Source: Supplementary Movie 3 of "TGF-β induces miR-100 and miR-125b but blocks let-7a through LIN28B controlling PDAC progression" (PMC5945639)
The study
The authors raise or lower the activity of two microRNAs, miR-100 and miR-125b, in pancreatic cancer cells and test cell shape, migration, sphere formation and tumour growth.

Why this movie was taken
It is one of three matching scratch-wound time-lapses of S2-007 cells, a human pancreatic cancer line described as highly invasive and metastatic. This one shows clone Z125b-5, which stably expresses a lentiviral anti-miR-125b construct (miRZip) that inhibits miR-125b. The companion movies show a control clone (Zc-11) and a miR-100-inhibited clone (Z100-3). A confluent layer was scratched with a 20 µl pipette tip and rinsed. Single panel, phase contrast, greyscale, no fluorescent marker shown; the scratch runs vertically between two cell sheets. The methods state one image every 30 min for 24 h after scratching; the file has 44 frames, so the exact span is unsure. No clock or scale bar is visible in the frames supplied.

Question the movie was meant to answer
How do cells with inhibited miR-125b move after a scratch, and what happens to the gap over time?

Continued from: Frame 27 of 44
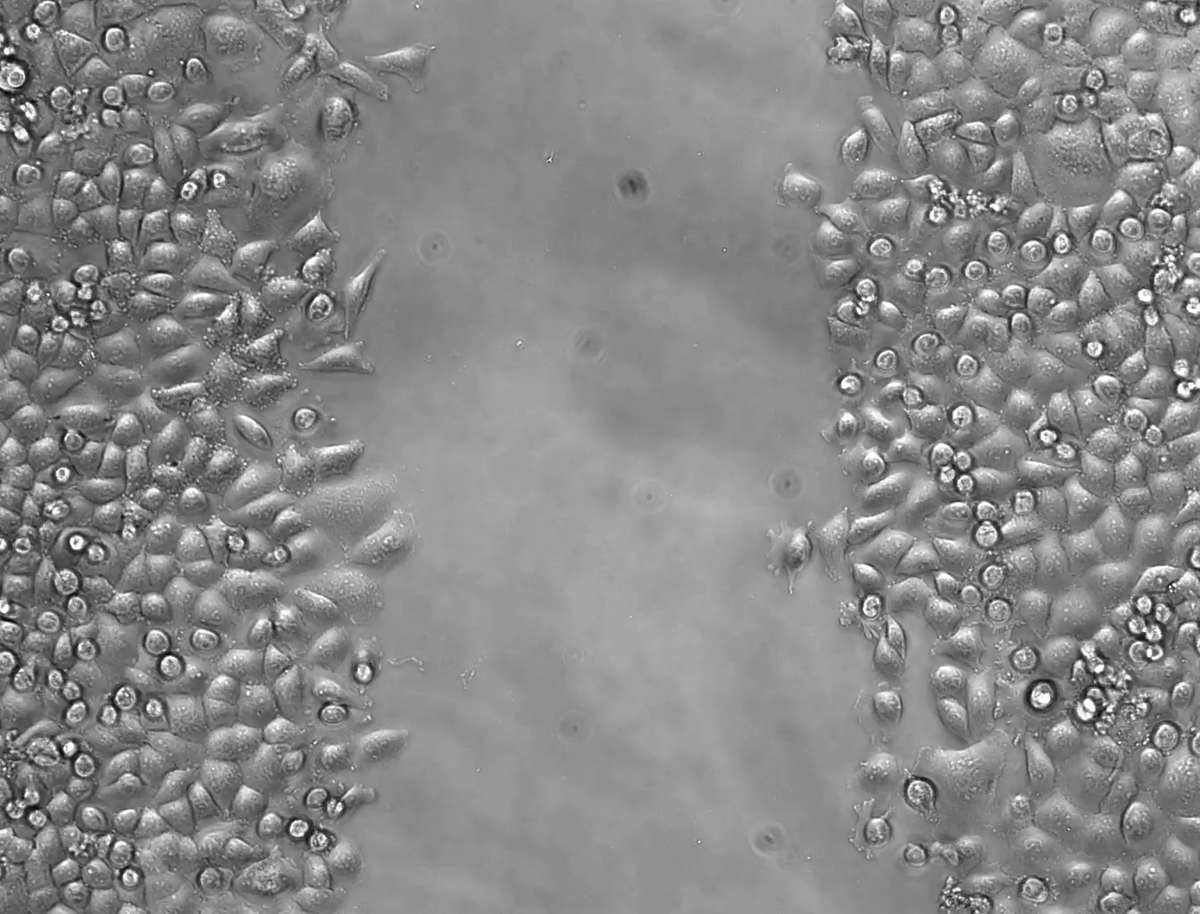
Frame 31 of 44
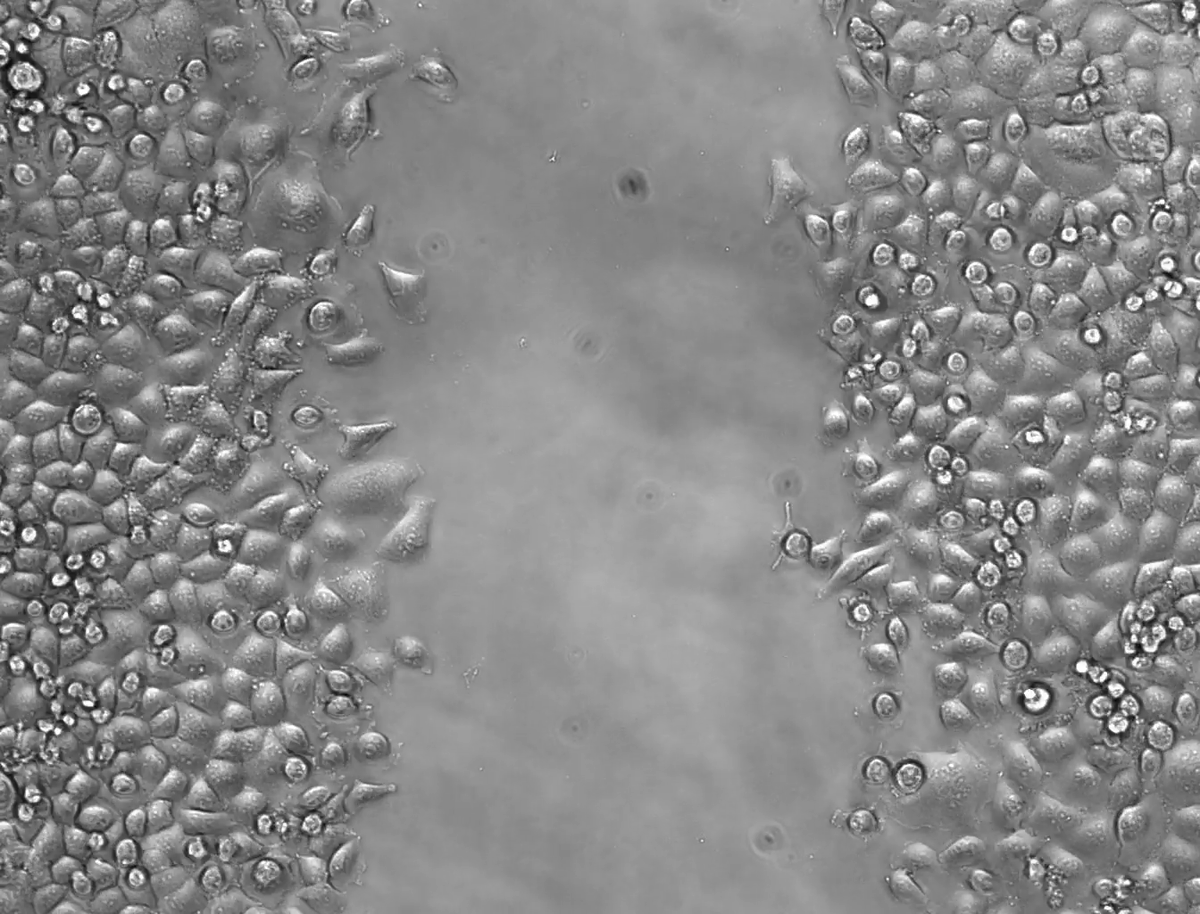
The margin cells on the first leader's front regain outward polarity, but still largely as individuals, so the gap narrows by only a few percent over a nominal two hours. The escaped cell, previously a spindle along the margin, widens over the first hour, then swings a broad, thin skirt into the space and moves out by about a cell length. This fits Rac-driven protrusion consolidating into one front, and shows its lost direction was recoverable. The second leader and its large flat partner keep edging out, though they begin to draw apart. At the top of that front, the first cell of the chain starts to leave its followers behind.

On the opposite front, the lone cell rounds up, leaving thin, straight processes. They now look more like retraction fibres than competing protrusions; mitotic rounding or adhesion loss could explain this. Higher up, a margin cell stretches into a broad wedge ahead of its neighbours.

Behind the second leader, the compact body left by the blebbing cell flattens and elongates among its neighbours, which supports division and argues against death. Elsewhere in the sheets some small, bright bodies stay shrunken, and a very large refractile sphere far behind the first leader persists without dividing.

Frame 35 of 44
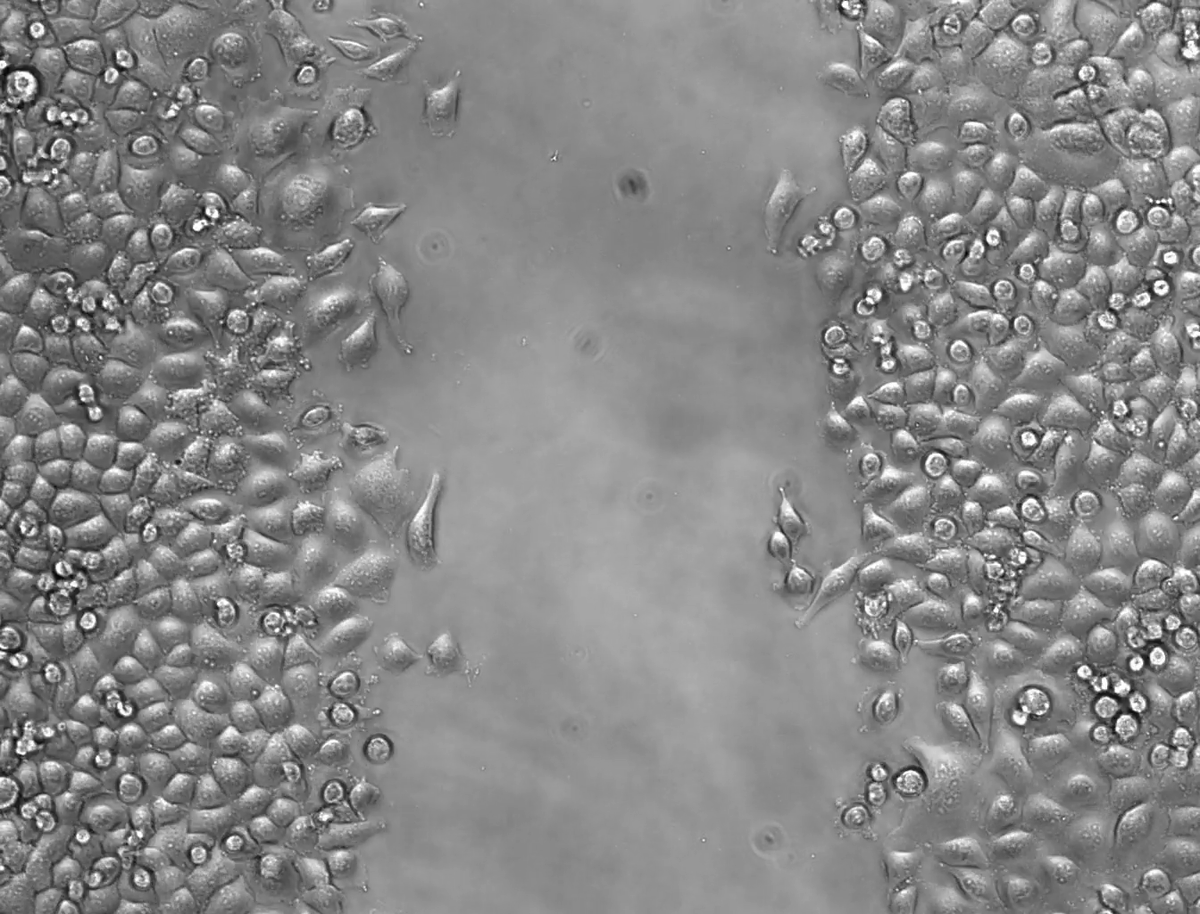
The lone cell on the opposite front divides, a clear mitosis ahead of the sheet, which resolves its rounding as mitotic rather than adhesion loss. It stays round for about one frame interval, turns lobed and blebbed like a cell in cytokinesis, then becomes two smaller cells that re-spread beside their persisting neighbour. One daughter elongates in the direction of an earlier retraction fibre; in other cells these fibres help orient division and guide re-spreading [PMC7614879]. Division adds a cell ahead of the sheet but little ground, and the gap barely narrows overall.

Cohesion and direction fail again on the first leader's front. The first leader itself retracts from a spindle into a rounded cell. The second leader parts from its large flat partner and narrows along the margin, so the local cohesion was temporary. The escaped cell also swings parallel to the margin, trailing a long process, and the front cell of the upper chain now sits alone in the space. Two cells lower down do edge outward.

Near the large flat cell on the opposite front, another rounded margin cell is replaced within one interval by two small bodies, probably daughters. Deeper in, rounded cells turn into a granular column whose fate is still open between cytokinesis and death.

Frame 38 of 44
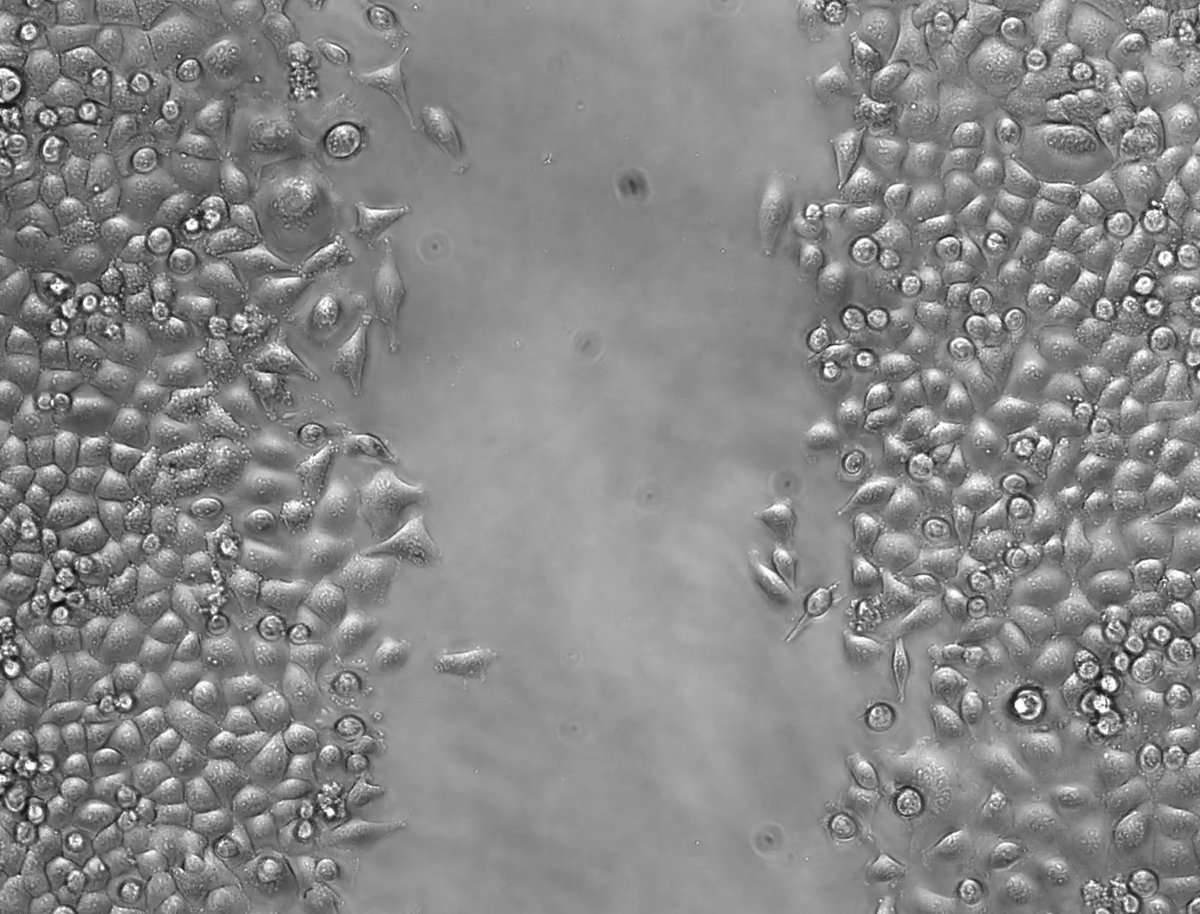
The margin cells keep swapping direction and contacts, so over a nominal 90 minutes the gap barely narrows, and what gain there is comes from the opposite front. The second leader shortens from its spindle shape, turns and fans into a wedge whose tail again reaches the sheet beside its large flat partner. Their parting was therefore temporary, probably because the leader could repolarise and re-adhere. Lower on that front, one of the two advancing cells elongates straight into the space and leaves its companion behind, another single-cell exit. The first leader, by contrast, stays a large, smooth sphere without dividing.

On the opposite front, the newly divided group keeps spreading, and its lowest cell lengthens and moves slightly outward. The spindle beside it abruptly draws its body into a compact oval within one interval, leaving thin processes that are probably retraction fibres. Given the earlier division nearby, this could be mitotic rounding, or simply lost adhesion.

Division also continues in and near the margins. The two small bodies beside the large flat cell on the opposite front flatten, confirming them as daughters. Behind that margin a rounded cell turns granular for one interval and is then replaced by two smaller bodies. Another, behind the upper margin of the first leader's front, has just become granular, and its outcome is open.

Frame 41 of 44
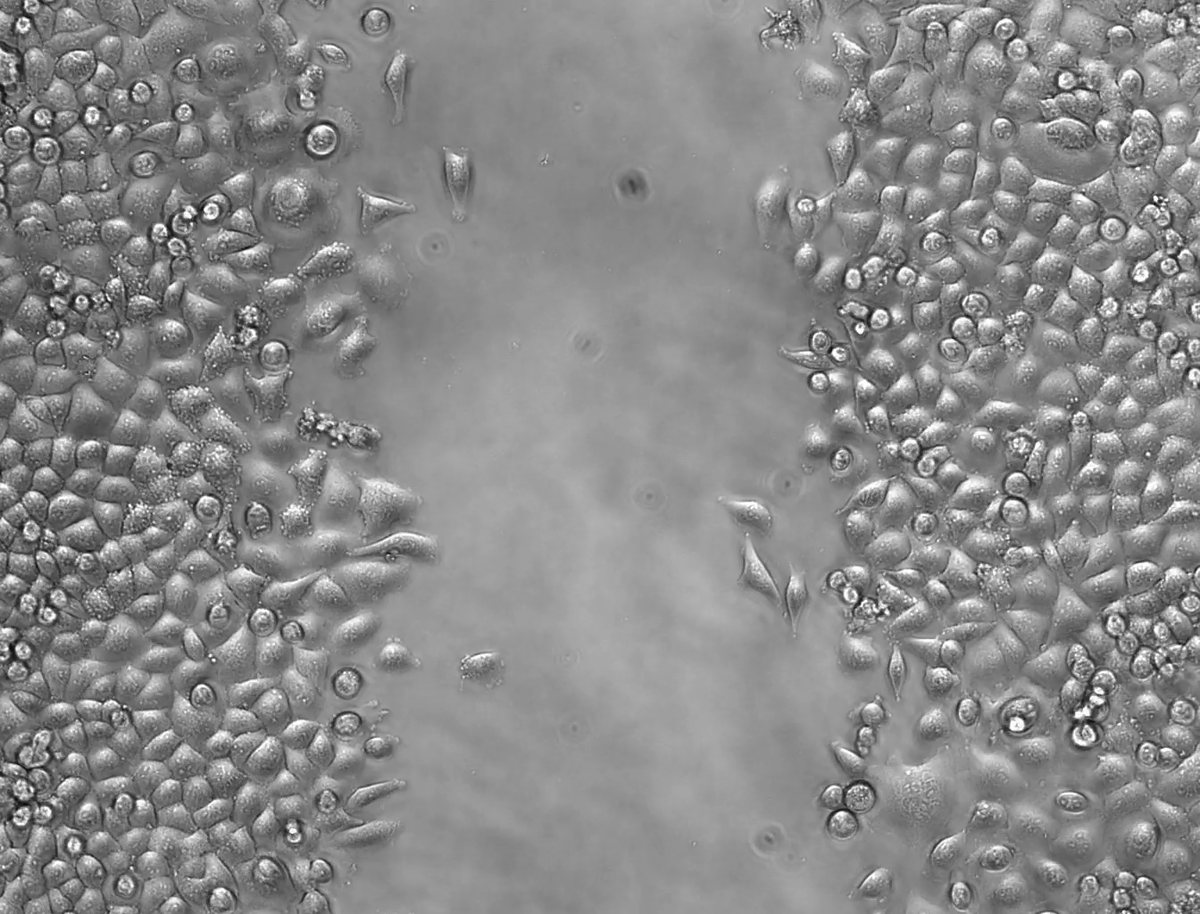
The opposite front gains slightly as its newly divided group disperses: the uppermost cell stretches into the space and the others elongate and move apart. The gap still barely narrows.

The neighbouring spindle retracts fully, rounds up against the sheet, turns into a lobed, blebbing body within another interval and then gives two similar small round bodies. Lower on that margin, a rounded cell takes the same course. Both repeat the lone cell's sequence, so they are probably divisions, although neither pair has flattened yet. Rounding before division costs the margin ground, because a mitotic cell gives up most of its adhesions.

On the first leader's front, a rounded cell and its compacting neighbour above the large flat cell become a granular chain within one interval; cytokinesis and death both remain possible. The second leader elongates outward, still tailing back to the sheet. The escaped cell exchanges its spindle for a broad, flat shape without advancing, while the former front cell of the upper chain, now alone, drifts mainly along the margin. The first leader remains an undivided sphere, longer than the other rounded cells took to divide, so a stalled mitosis or lost adhesion is likely. The lower single-cell exit shortens after little progress, so protrusion still yields little directed migration.

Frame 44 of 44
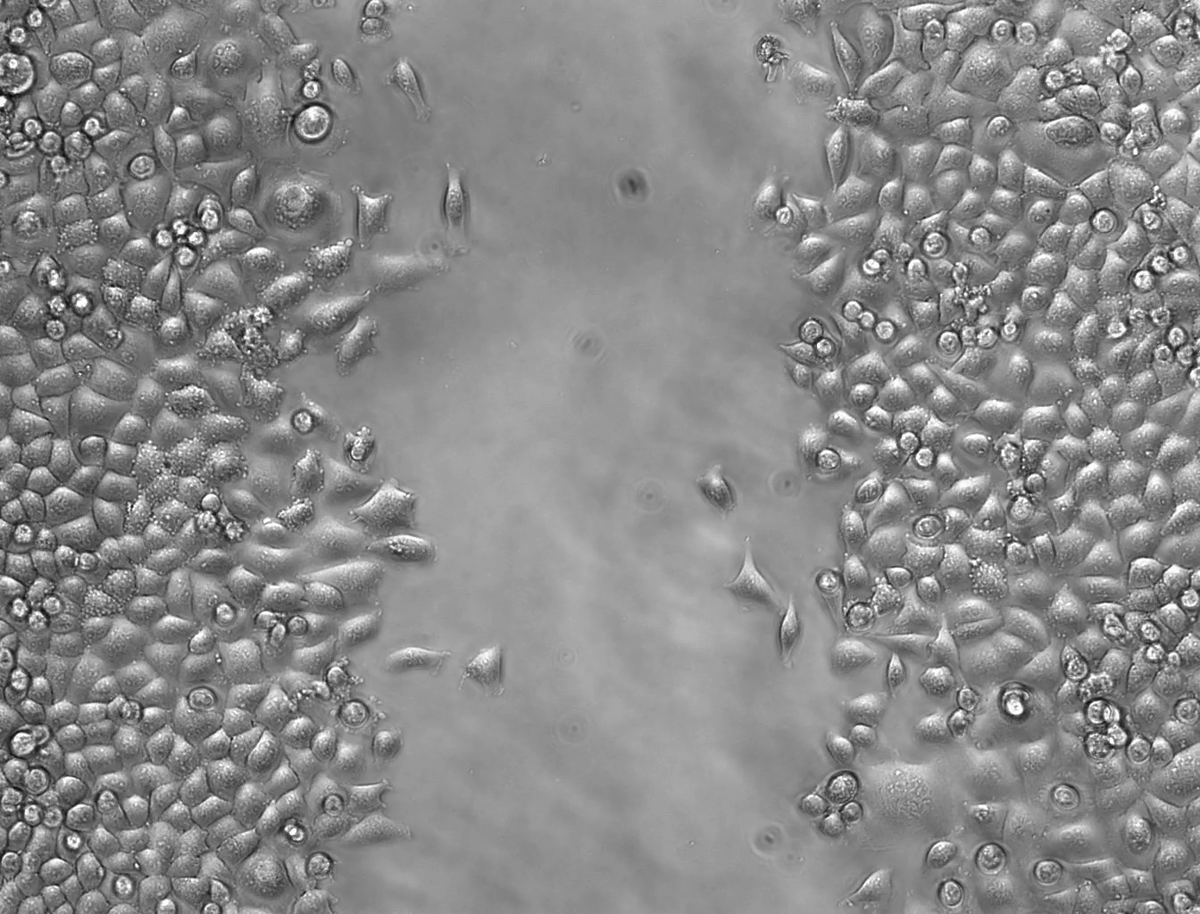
The margin cells end the movie as they have mostly behaved, protruding and repolarising individually, so the gap barely narrows and remains wide. Above the large flat cell's position, the escaped cell, now thin and flat, extends outward by about a cell length, while the second leader shortens and the former front cell of the upper chain narrows along the margin. The lower single-cell exit fans out without clear progress as its companion elongates toward it. Opposite, the uppermost daughter-group cell moves slightly outward, then compacts.

Division is now well supported near both margins. On the lower opposite margin, one body of the earlier pair spreads flat, confirming it as a daughter, and in the rounded group beside it one large cell blebs and is replaced by two smaller bodies. At the top of the first leader's front, another rounded cell blebs for one interval and becomes a pair. The granular chain above the large flat cell resolves into two bodies, and clusters lower on that front collapse to small compact bodies with debris, so division and some death remain hard to separate there. The first leader is still an undivided sphere.

The control clone closed its gap by about the nominal time of frame 38, so this clone closes much more slowly despite dividing. Weakly directed crawling probably explains more of that than lost proliferation, but one clone cannot prove the cause.

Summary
After scratching, S2-007 margin cells lose contact on one side. In other epithelia, this triggers Rac-driven protrusion, new integrin adhesion and myosin-driven rear retraction, with junctions passing tension backward. Here the margin cells re-spread within about 1 h (nominal times, frame 3), giving the fastest gain. By 4.5 h (frame 10) the gap had narrowed by a little under a fifth, and one leader had separated from its sheet. From there to 11.5 h (frame 24), wedges and spindles protruded, stalled, turned and sometimes rejoined their neighbours, so closure slowed. Around 16–17 h (by frame 35) an isolated cell ahead of the opposite sheet divided, and its group then dispersed. By 21.5 h (frame 44) between a third and two-fifths of the gap had closed. Both sheets stayed broadly continuous behind ragged fronts while many rounded cells blebbed and became paired daughters and some shrank and probably died. Weak directional persistence probably limited the advance more than any inability to protrude or divide.

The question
Largely answered for these clones, not for the cause. The miR-125b-inhibited cells move slowly and mostly as individuals: both fronts advance early (frames 1–10), then creep unevenly (frames 10–44), leaving about three-fifths of the gap open or slightly more. In the matching control movie the gap had lost over a third by frame 10 and over two-thirds by frame 24, and was closed by about frame 38. The miR-100-inhibited clone stayed open too, with a little over half its gap left at frame 44. The control gap began about 15% narrower, far too little to explain the difference, and its fronts also covered more absolute distance. Slow closure therefore accompanies miR-125b inhibition, but one movie per clone cannot exclude clonal differences; several clones and rescue would. Division contributes to all three, and the exact duration is uncertain.

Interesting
Leaders separate, reverse and re-adhere (frames 10–44). Loose contact alone is unlikely to slow closure, because the control's slimmer, more spindle-like cells also advance as loose groups, yet close. The inhibited cells look more polygonal and perhaps more epithelial, with poor persistence. I am confident of the behaviour, not the cause. Tracking with a Rac biosensor and labelled E-cadherin, in control and rescued cells, would test it.

Many one-frame granular clusters are probably cytokinesis: rounded cells bleb, then leave two small bodies that can flatten (frames 11–14, 24–31, 34–37 and 39–44). Others stay shrunken and probably die. The first leader rounds by frame 36 and never divides, perhaps stalled in mitosis. Proportions are unknown; labelled histone plus a caspase-3/7 reporter, imaged every few minutes, would separate them, and blocking proliferation would isolate migration.

Very large, flat cells persist among small neighbours, one of them at the front with the second leader (frames 10–35). They could be polyploid or senescent and may anchor or steer the margin. Their presence is clear; both interpretations are speculative. DNA content, senescence markers and laser ablation of such cells would test them.

